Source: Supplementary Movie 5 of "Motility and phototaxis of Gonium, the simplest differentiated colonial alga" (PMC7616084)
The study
The authors combine tracking of swimming colonies, flow measurements, high-speed imaging of flagella and modelling to ask how the 16-cell green alga Gonium pectorale swims and steers relative to light. A colony has 4 central and 12 peripheral cells, each with two flagella 30-40 µm long and one eye spot.

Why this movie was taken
Freely swimming colonies move in three dimensions, so flagella are hard to follow. Here one colony is held by gentle suction on a glass micropipette (right side), giving a steady view. In these experiments the colony is seen from its posterior side, first under red illumination that does not trigger phototaxis; then blue light from an LED is switched on as a step-up in intensity, from beyond the bottom of the image. The cyan bar at the bottom edge in the last frame probably marks blue light on; the text does not explain it. Transmitted-light greyscale, single panel, no fluorescent marker mentioned. Scale bar 20 µm. Frame rate, exact light intensity and real duration of this movie are not stated; many frames are repeats.

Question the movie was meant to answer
Does flagellar beating change when the light is stepped up, and if so in which cells, how and for how long?

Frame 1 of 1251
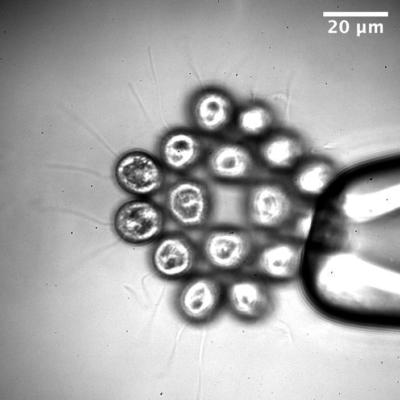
This Gonium colony is a plate of 16 cells held together by extracellular matrix, and all 16 can be made out: four central cells around a gap and twelve peripheral cells around them, one partly hidden at the pipette mouth. From other work, the central pairs beat in a breaststroke resembling that of Chlamydomonas and mainly add thrust. The two flagella of each peripheral cell beat roughly in parallel, and their slightly tilted strokes both push the colony forward and spin it about its axis. Spinning sweeps each eyespot past the light. The eyespot shades nearby photoreceptors directionally, and light-gated currents probably alter flagellar beating through calcium. With no known central coordinator, steering would come from each cell adjusting its own stroke, so that thrust becomes uneven around the rim.

Suction now stops swimming and spinning, so a blue step can be tested on cells in fixed positions. The colony appears to be in its baseline state under red light, with no light bar shown. Long flagella extend outward from rim cells on the free sides, some straight and others curved, as expected of flagella caught at different stroke phases. One frame cannot establish beat frequency or synchrony. Central flagella are not resolved, probably because they point away from this posterior view, along the line of sight.

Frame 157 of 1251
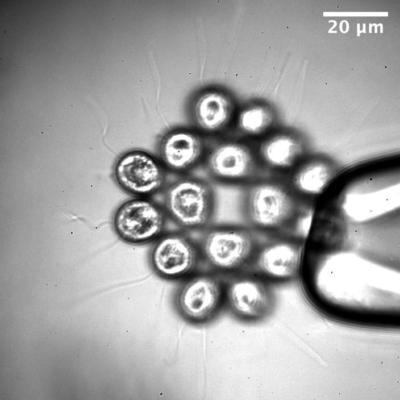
The rim cells are beating actively while the colony is held, which supports the earlier reading that straight and curved flagella were phases of a stroke. On the side opposite the pipette, one cell's flagellum extends outward in a long, gentle curve, folds sharply near its base, extends again, and is now kinked once more. Axonemal dyneins probably drive these bends by sliding microtubule doublets, alternating an extended power stroke with a folded recovery stroke.

Flagella keep their own rates: the lower outermost cell's complete a stroke about every 9 movie frames, while the topmost cell's two take about 6.5 and 8. Such differences rule out one rhythm around the rim, and even within a cell the pair can slip. Some upper-rim flagella lie roughly parallel at this moment, as expected for peripheral pairs. The cell bodies barely move, so suction resists the thrust, which must instead drive the surrounding fluid.

No light bar has appeared and no flagella have stopped for long, so these rates are the pre-stimulus baseline.

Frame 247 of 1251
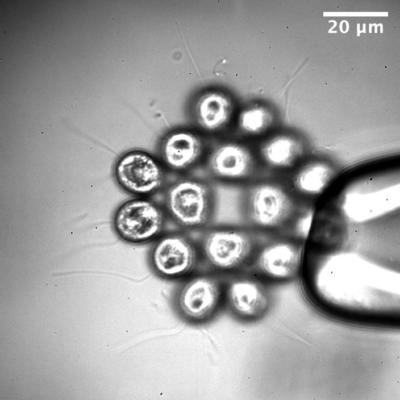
The peripheral cells keep cycling through their strokes with no sign of a light response, and each seems to run on its own rhythm. The upper outermost cell alternates between a long outward extension and a tight fold close to the cell about every 6-7 movie frames; the lower outermost cell next to it takes about 8.5. Neighbours whose rates differ this much cannot hold a fixed phase, as expected if each cell drives its own axonemes without a central pacemaker.

One lower-rim flagellum hooks, shortens and almost disappears before reappearing straight. It is probably bending out of the focal plane, which fits tilted, three-dimensional strokes better than a loss of length. The bright spots at the upper cells' folds have the same likely cause, with part of the flagellum pointing along the line of sight.

An out-of-focus body, probably another alga, casts a broad shadow that sweeps sideways past the lower rim toward the pipette. With no light bar yet, this is not phototaxis. The colony's cell bodies stay in place, and this pattern of strokes is the baseline: a brief fold cannot by itself be read as a response to light.

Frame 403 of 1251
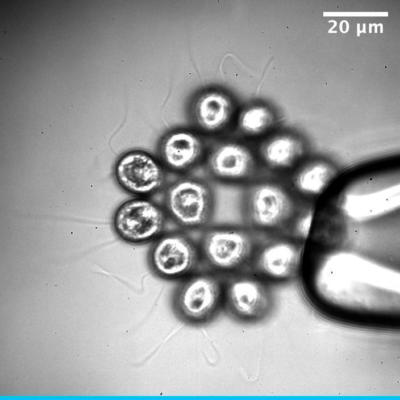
The colony answers the light step by slowing and reshaping its strokes, without stopping. The bar probably marking onset appears by frame 253. Within about a dozen frames, one or two strokes, the upper outermost cell gives up its tight fold: its flagellum now recovers through an open kink, raised away from the source and lying in the focal plane. Each stroke takes about 9 frames instead of 6-7. Its upper neighbour and the topmost cell also lose their compact folds and regular baseline rhythm.

On the lower rim, nearest the source, the bottom cell's flagella keep extending and hooking, but one now hooks only about every 15 frames, against 6-9 before. Its partner slows much less. The lower outermost cell's stroke lengthens from about 8.5 to 10 frames. The pipette's faint tremor keeps its rhythm, so this is not a change in frame timing.

Gonium's peripheral cells are known to show such a drop after a light step [PMC7616094]. Channelrhodopsin currents and calcium entry into the flagella probably cause it. The open kink may mean a flatter stroke that gives less axial thrust. That far-side cells respond too suggests that light also reaches their photoreceptors, perhaps through the translucent colony; this is a guess.

The sideways shadow continues on its course and leaves beside the pipette.

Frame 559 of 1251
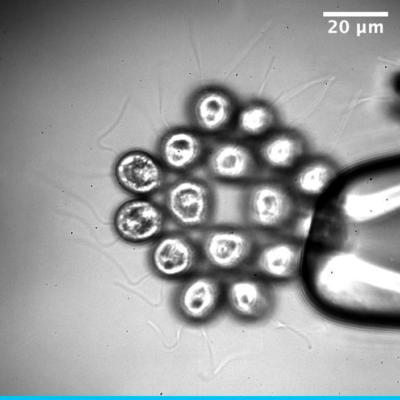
The colony's strokes stay slow and reshaped with the light still on, on both the lit and far sides, so the response has lasted many beats and is not over. The upper outermost cell repeats the same sequence about every 9 movie frames: a sharp kink near the base, then a hook nearer the tip, then a straight flagellum. Bends therefore travel from base to tip, as dynein-driven recovery strokes should. A second flagellum beside it, probably the same cell's, is slower still at about 11 frames per stroke, against about 6 under red light.

On the lower rim, one flagellum of the bottom cell hooks only every 12-15 frames early on, while its partner takes about 7.5. The two flagella of one cell may thus respond unequally, as the pair nearer to and farther from the eyespot do in Chlamydomonas [PMC7616094]. The lower outermost cell takes about 10 frames per stroke. It and the cell below it now each hold two similarly curved flagella side by side, which fits the parallel stroke of peripheral pairs.

A dark, lobed body moves in beside the pipette and toward the light, with flagellum-like threads around it. It is probably another alga, perhaps phototactic, though drift is possible. Its flow could disturb nearby flagella.

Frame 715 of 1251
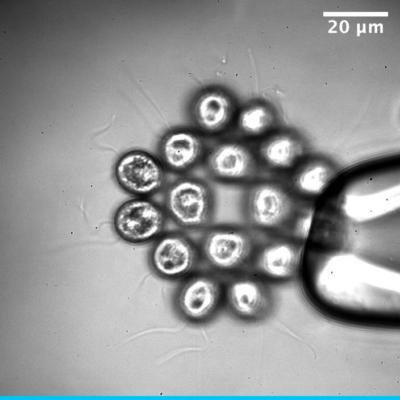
The colony's flagella speed up again while the light stays on, so the cells are adapting. The slow flagellum beside the upper outermost cell goes from about 11 movie frames per stroke to about 6, its red-light rate. That cell's other flagellum returns to 6-7 frames, the lower outermost cell to about 9, and one of the topmost cell's from 9 to under 8. On the lower rim, the bottom cell's slowed flagellum recovers more gradually, reaching about 8 frames. Stroke shape follows: the upper neighbour and topmost cell resume compact folds, while the upper outermost cell's fold stays partly open for longer.

Recovery thus takes roughly 400-450 frames from the step, many strokes rather than one. Similar drop-and-recover responses are known in Gonium, where adaptation time roughly matches one colony rotation [PMC7616094], and in Volvox, where flagella return to normal beating after 2-3 s [PMC2920248]. In a free, spinning colony, such timing would ready each cell for its next pass through the light. Holding removes that spin, so the cells here see one lasting step.

The visitor, a cluster of rounded cells and so probably another colonial alga, enters further and then leaves sideways. This weakens my suggestion that it was swimming toward the light. The cells beside the pipette continue beating after it goes, so its flow did not cause any lasting disruption.

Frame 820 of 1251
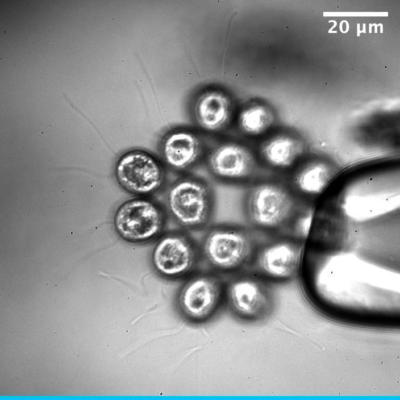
The colony is beating at close to its red-light pace although the light is still on, so adaptation is nearly complete. The upper outermost cell again takes about 6-7 movie frames per stroke and folds tightly, and the slowed lower-rim flagellum reaches about 7. On the shaded rim near the pipette, cells go through extended, folded and hooked strokes: one flagellum stretches out along the glass, a hooked one follows, and now little can be seen, probably because the strokes have left the focal plane. The upper outermost cell now holds two long flagella splayed apart, while its upper neighbour's pair lies nearly parallel. The parallel stroke is therefore a tendency, and the two flagella of one cell can differ in angle or phase.

Lower-rim flagella now look more hooked than those opposite, but they were long and extended shortly before, so this is probably stroke phase rather than a light-driven asymmetry.

Two dark bodies move in, one beside the pipette and a blurrier one from the side away from the light. They are probably other algae at different depths. Only the second moves toward the source, too little to demonstrate phototaxis.

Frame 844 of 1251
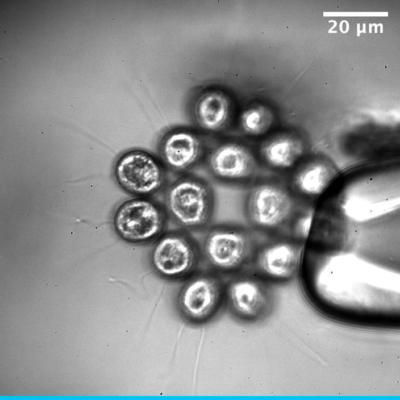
The colony's cells keep cycling through full strokes under sustained light, and outermost neighbours do so out of step. The upper outermost cell folds its splayed flagella into tight curves, extends them, folds again and now reaches outward. The cell below it alternates between one long straight flagellum and a short hooked form, often extending while its neighbour is folded. This fits separate rhythms, though sparse sampling can distort their apparent periods.

On the lit lower rim, hooked flagella loop and extend repeatedly, ending as a nearly straight, parallel pair. That supports reading the earlier hooks as stroke phase. Shaded cells beside the pipette bring long flagella back into view, so they had not stopped.

The blurry visitor drifts toward the colony and the source, while the one by the pipette edges inward. Phototaxis is possible, but flow from the tethered colony or the suction could draw both in. The dimmer look of the adjacent upper-rim cell is probably the visitor's out-of-focus shadow, not a change in the cell.

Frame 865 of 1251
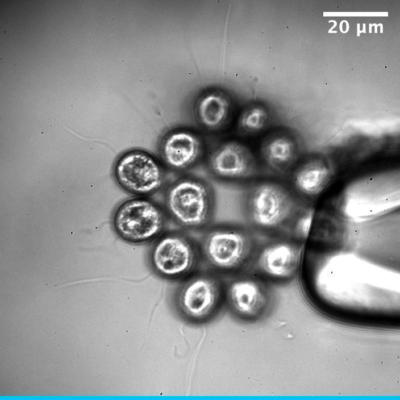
The colony goes on beating under sustained light, and its cells repeat full strokes on both sides. On the shaded rim, the topmost cell's flagella go from hooked to long and extended, hook again, then reach straight outward. On the lit side, the cell below the outermost pair also alternates between hooks and long extensions. Neither side shows a lasting arrest.

On the lower rim, the pair that was straight and parallel has split: one flagellum is now hooked while its partner stays extended. Coordination within a peripheral cell therefore looks looser than I suggested earlier, perhaps because the two axonemes can slip in phase.

The blurry visitor's shadow spreads over the shaded upper rim as it drifts further toward the source. The cells there look smaller and dimmer, but probably only because it alters the transmitted light. Their neighbouring flagella keep moving. The other visitor creeps along the pipette until it nearly reaches the colony; suction-driven flow or its own swimming could explain this.

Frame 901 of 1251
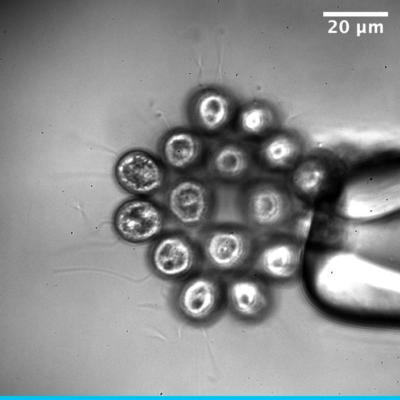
The colony keeps beating under sustained light, with no lasting arrest on either side. On the shaded rim beside the pipette, flagella reach far out, coil into tight hooks, extend and hook again, ending as short fragments, probably because most of their length has left the focal plane. On the lit lower rim, hooked flagella fan out into long extensions, including those of the cell nearer the pipette, before only pieces remain in focus. Since both sides repeat these shapes, the shortened look is better read as stroke phase and tilt than as a response to light. The topmost cell now holds its pair nearly parallel.

The shaded-rim cells have regained their brightness while the central cells and gap have dimmed, which supports the view that the drifting visitor's shadow was responsible, now passing over the colony's centre toward the source. The pipette visitor's dark outline now overlaps the adjacent rim cell, dimming it too; whether they touch is unclear.

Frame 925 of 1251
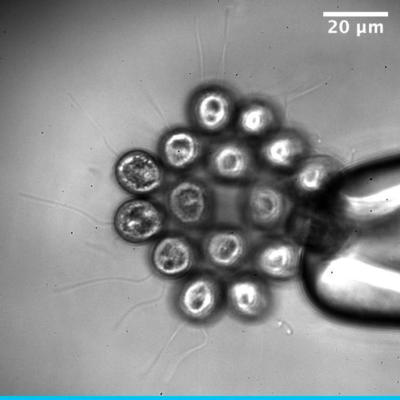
The colony is still beating under sustained light, and its rim cells again reach full extension on both sides. The fragments seen last time were therefore flagella partly out of focus: the lower outermost cell's flagellum, folded or short in most views, reaches straight out and now stretches about 30 µm in a shallow wave, near the expected full length. The topmost shaded cell's pair shortens, then extends nearly parallel. On the lit lower rim, hooked flagella have opened into a roughly parallel pair, one kinked near its base. Neither lit nor shaded cells show lasting suppression.

The pipette visitor passes over the adjacent rim cell and across the pipette mouth, toward the source. The rim cell darkens, then brightens in place, so this was shadowing rather than damage. Phototaxis is possible, but suction leaking at the mouth could also draw the visitor there. The other visitor's shadow also shifts toward the source: the upper central cell brightens while the lit-side rim dims.

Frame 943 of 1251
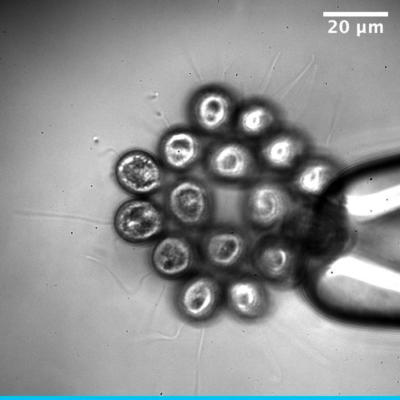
The colony continues beating under sustained light, with no lasting arrest on either side. The lower outermost cell folds its extended flagellum, reaches out, folds again and now holds it nearly straight, so its long extension last time was one stroke phase. On the lit rim, the parallel pair has separated into a sharply kinked flagellum and a nearly straight one, again showing loose coordination within a cell. Upper-left rim cells now show short pieces and bright spots where long flagella appeared moments earlier; these are probably segments pointing along the line of sight, supporting three-dimensional strokes.

The pipette visitor lingers over the mouth while its shadow edges toward the source. The upper adjacent rim cell clears as the lower one progressively dims in place, which fits shadowing rather than injury. The visitor has not been drawn into the bore, so suction capture looks less likely, though phototaxis remains unproven. The central gap also brightens, probably as the other visitor's shadow moves on.

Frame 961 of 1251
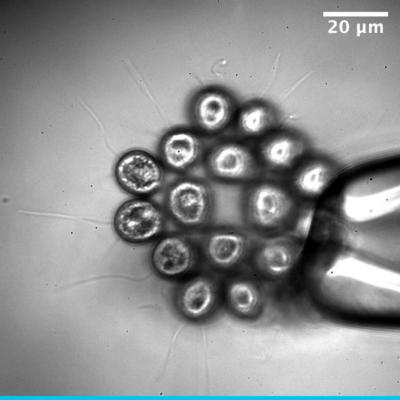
The colony's cells go on beating under sustained light on both lit and shaded sides, with no lasting arrest. The upper outermost cell and its upper neighbour, which showed only bright spots and short pieces, again hold long, nearly straight flagella, supporting the view that those pieces were segments tilted along the line of sight. The lower outermost cell folds and re-extends more than once, so its similar outstretched posture at both ends hides intervening strokes. On the lit rim, the kinked flagellum has straightened beside its extended partner, while a neighbouring cell's flagellum reaches out in a shallow wave.

The pipette visitor leaves the mouth and spreads its shadow toward the source, between the lower rim and the glass. The nearby central cell clears first, then the adjacent lower rim cell begins to brighten as the next one dims, fitting passing shade rather than injury. Leaving the mouth further weakens suction capture; phototaxis is possible, but flow driven by the colony could also carry it.

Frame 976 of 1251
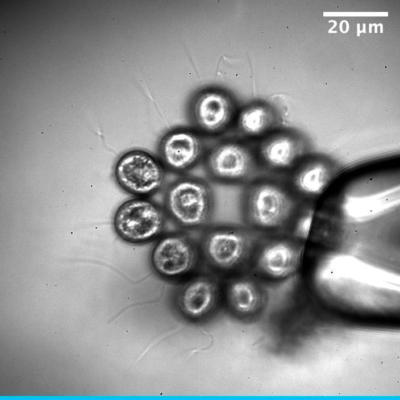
The colony's cells keep running full strokes under sustained light, with no lasting arrest on the lit or shaded side. The two outermost cells are both folded early on, then extend in turn: the upper one reaches out while the lower is folded, and the reverse follows. Their relative timing therefore still shifts, as expected of cells without a fixed phase lock.

On the lit rim, flagella move repeatedly between long extensions and curves. Two now bend sharply near their bases while their outer parts stay extended, consistent with bends that start at the base, probably through locally uneven dynein activity. A nearby pair has one extended and one looped flagellum, again showing loose coordination within a cell.

The visitor's blurred body emerges steadily from between the rim and the glass, still heading toward the source, and the lower rim cell by the mouth regains brightness in place, supporting shading. Its sustained course strengthens the case for phototaxis, but colony-driven flow remains possible.

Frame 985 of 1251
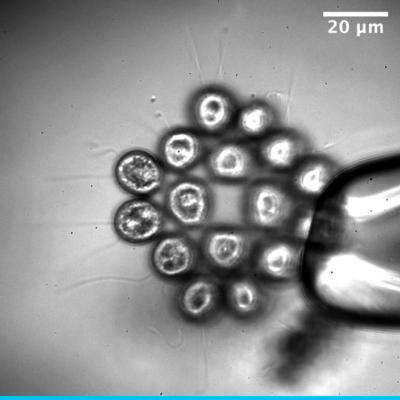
The colony's cells continue full strokes under sustained light, with no lasting arrest on either side. The lower outermost cell holds its flagella extended, folds them until little more than bright spots remain, then reaches straight out again, so its similar start and end postures conceal a complete fold. The upper outermost cell swings from a folded shape to a raised curve and now appears to hold one flagellum straight and the other hooked, another sign that a cell's two axonemes can differ in phase. On the lit rim, hooks give way to long, wavy extensions, then to a small hook beside a straight flagellum, while the topmost shaded cell replaces an arched stroke with a straight, slightly splayed pair.

The pipette visitor moves clear of the rim toward the source, opening a bright gap behind it. Its outline narrows to an elongated shape, perhaps a plate-like colony turning edge-on. Continued travel away from the mouth argues further against suction and favours swimming, but the rim's flagella could still be pushing it.

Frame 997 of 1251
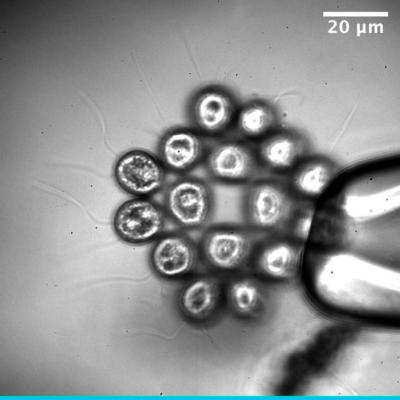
The colony keeps beating under sustained light, and many rim cells now reach full extension close together in time. Long flagella fan out from the shaded rim and both outermost cells, most shrink to faint pieces and bright spots, then long ones return. This rough agreement does not overturn my view of separate rhythms, since independent cells can drift briefly into similar phases, but weak coupling through the fluid or matrix is possible.

The upper and lower outermost cells each now hold a flagellum in a similar shallow S, with a bend near the base and a straighter outer part, as when dynein-driven bends travel outward. Lit-rim flagella open into long curves, thin to faint lines, then extend again, so the lit side is not selectively stopped.

The visitor comes into sharper focus as a narrow dark band, supporting an edge-on plate. It moves away from the colony and further toward the source, roughly across its long axis, as a Gonium plate would swim; phototaxis is more plausible but unproven.

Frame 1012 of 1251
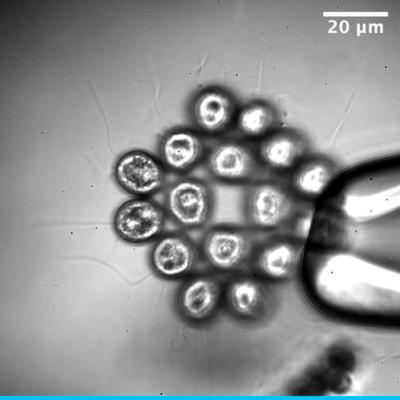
The colony keeps beating under sustained light, and neighbouring cells on the upper rim again pass through similar stroke shapes close together in time. Their flagella shrink to bright spots and short pieces, fan out nearly straight, bend, straighten, and bend again. The lower outermost cell does not follow: it is folded when they are last straight, and reaches straight out now that they are bent. Any coupling through fluid or matrix is therefore probably local and weak, though sparse sampling can make separate rhythms look matched.

The lower-rim cell beside it twice shows a sharp bend near its base with a long outer segment, with short and extended forms in between, so this is a recurring stroke phase rather than a stuck flagellum. Flagella nearest the source also still reach out and curve, so the light has not arrested the lit side.

The visitor continues toward the source, and its trailing end resolves into separate rounded cells. This strengthens its identity as a colonial alga, probably tilting or spinning as it swims.

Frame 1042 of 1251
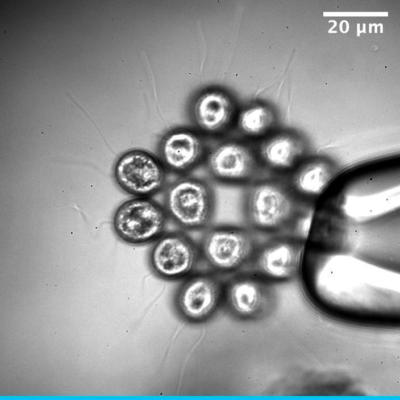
The colony keeps beating under sustained light, and its most strongly lit cells still make full strokes. On the lower rim, flagella go from faint pieces to long extensions, pass through a hook with a bright spot, and now reach toward the source as two long, shallow waves lying roughly parallel. Their similar curvature fits paired peripheral flagella bending nearly in phase, though such pairs have split before.

Upper-rim flagella shorten to stubs, then fan out again almost straight. The lower outermost cell alternates between outstretched and kinked shapes and is kinked now, while its upper neighbour is extended, so local timing differences persist.

The colonial visitor blurs and has largely left the field toward the source, probably also changing depth. The other visitor's diffuse shadow beneath the lower rim fades too, after drifting the same way. Two bodies entering from different places but both travelling toward the light make phototaxis more plausible, although a shared background flow could carry both.

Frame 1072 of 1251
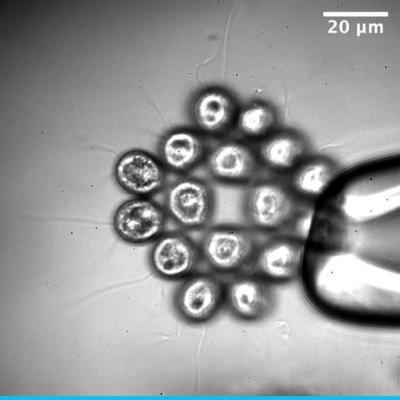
The colony keeps beating under sustained light, and the cells nearest the source still complete strokes. On the lower rim, the pair of parallel waves shortens to small pieces, reopens as a rounded hook, then separates into one long, nearly straight flagellum beside a short, kinked one. The pair's parallel shape was therefore brief, as if the two axonemes drift in and out of phase. The lit-side cell nearer the pipette also shows a long extension, then a tight hook, so it has not stopped either.

The topmost shaded cell now has one flagellum extended and the other strongly looped, so this mismatch within a cell occurs on both sides and cannot be credited to the light. The lower outermost cell folds and re-extends, ending straight.

The visitors' remaining shadow withdraws toward the source and the medium below the rim brightens. The lit-side cells stay in place and keep beating, so the visitors' passage left no lasting visible effect on them.

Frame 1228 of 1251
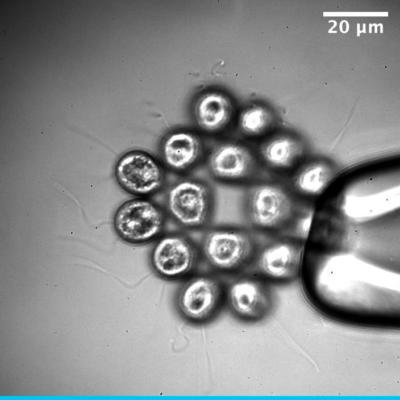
The colony's cells still complete full strokes late in the light period, on both the lit and shaded sides, so no lasting arrest develops. The lower outermost cell's flagella go from straight to hooked and back, then bend near the base with a long outer part. In the cell below it, the sharp bend lies near the base early on and further out now, as expected if dynein-driven bends travel toward the tip, though these views come from different strokes.

On the lower rim, the next cell repeatedly pairs a loop with a nearly straight flagellum, but briefly holds both extended and roughly parallel. Its two flagella keep slightly different rates, about 6 and 7 movie frames per stroke, so their offset must keep changing. The topmost shaded cell goes from long extensions to curled fragments, so curling is not confined to the lit side.

The visitors' last shadow has gone. The lower outermost cell takes about 8-9 frames per stroke and the upper outermost 6-7, much as under red light, and the tight folds persist. The cells therefore remain adapted to sustained light, and the earlier slowing does not return.

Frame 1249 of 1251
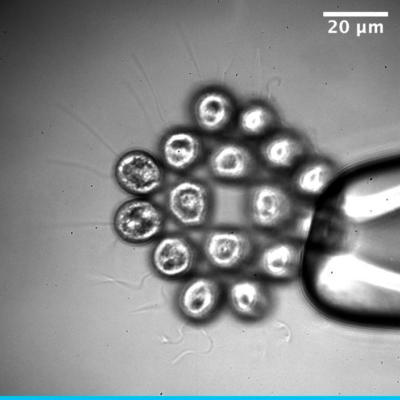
The colony ends the movie still beating under sustained light, with stroke shapes like those seen under red light. Upper-rim and upper outermost cells fan out long, nearly straight flagella, shrink to bright spots or short pieces, and fan out again more than once, ending extended with the upper outermost pair splayed. Lit lower-rim cells also reach full extension, but are hooked or curved the last two times the upper rim fans out, and extended when it shrinks between them. Earlier both sides extended together, so their relative timing shifts, as expected of separate rhythms; this is not evidence of a lit-side response.

Near the pipette, a shaded flagellum bends, stretches out, then leaves the focal plane.

The movie thus rules out lasting arrest on either side. What the light step did was slow and reshape the strokes; both changes had reversed well before this point. Such a drop, if larger in the cells facing the light, would let the shaded side push harder and turn a free colony toward the source, before adaptation readied each cell for its next pass. This held colony's unchanged cell positions leave each eyespot's orientation essentially fixed, so no new step arrives and the adapted beat simply continues.

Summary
A Gonium colony swims with flagella that its 16 cells drive individually, without a known central pacemaker. Matrix holds the cells in a plate, and dynein-driven bends probably produce the rim cells' alternating extended and folded strokes. In other work on green algae, eyespot-shaded photoreceptors alter beating through calcium; here, unequal changes around the rim could steer the colony.

Suction kept the cells in place throughout. Under red light (frames 1-250), rim flagella beat at their own steady rates, one stroke every 6-9 movie frames. The bar probably marking blue light appears by frame 253 and remains. Strokes then slowed and changed shape within one or two beats, stayed slow for about 300 frames, and regained their red-light rate and form by about frames 700-800, on both the lit and far sides. No flagellum that could be followed stopped for long. Other algae passed: one shadow crossed sideways past the lower rim from before the light step (about 120-390), one colony entered and left beside the pipette (about 480-620), and two more passed at about 760-1080. The last two dimmed cells only temporarily. Central flagella were never resolved.

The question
Beating does change when the light is stepped up: it slows and then adapts. The upper outermost cell went from 6-7 to about 9 frames per stroke, and a second flagellum beside it, probably its own, from 6 to 11 or more. The lower outermost cell went from 8.5 to 10. On the lit lower rim, one flagellum of the bottom cell went from 6-9 to about 15, its partner from about 6.5 to under 8. The topmost cell's rhythm also fell, so the response was not confined to the lit side. Stroke shape changed most clearly on the upper outer rim, where tight folds became open kinks raised away from the light by frame 268. Most flagella had recovered by about frame 700, roughly 450 frames after the step, and the lit-side one slightly later. This matches the drop-and-recover response reported for Gonium [PMC7616094].

The real durations are unknown because the frame rate is not given. Cells beside the pipette and the central cells could not be timed, so the movie does not establish whether the lit side responded more strongly overall. Hooks on the lit side in frames 820 and 1249 are stroke phases, not a response.

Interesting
First, the two flagella of one rim cell can run at different rates. The topmost cell's pair took about 6.5 and 8 frames before the light and again late on, and the bottom cell's pair slowed very unequally. Basal coupling may be loose, and the flagella nearer to and farther from the eyespot may differ in light sensitivity, as in Chlamydomonas. I am fairly sure of the rates, less of the cause. Locating each eyespot during high-speed tracking, or perturbing basal-body connecting fibres, would test it.

Second, cells on the side away from the lamp also slowed and changed shape. Light may reach their photoreceptors through the translucent colony, or eyespots may not all face outward; both are guesses. Stimulating single cells with a narrow beam would separate direct from indirect responses.

Third, upper-left neighbours with nearly equal rates extended and folded together for a while (about 1000-1125), whereas the slower lower outermost cell did not join them. Weak coupling through fluid or matrix is possible, but similar rates alone can hold cells in step for a few strokes. Long phase records at different viscosities could decide; my confidence is moderate at best.

The two late visitors drifted toward the source, so phototaxis is plausible, but earlier ones went sideways and background flow could carry them. Reversing the light while tracking passive beads would test this.

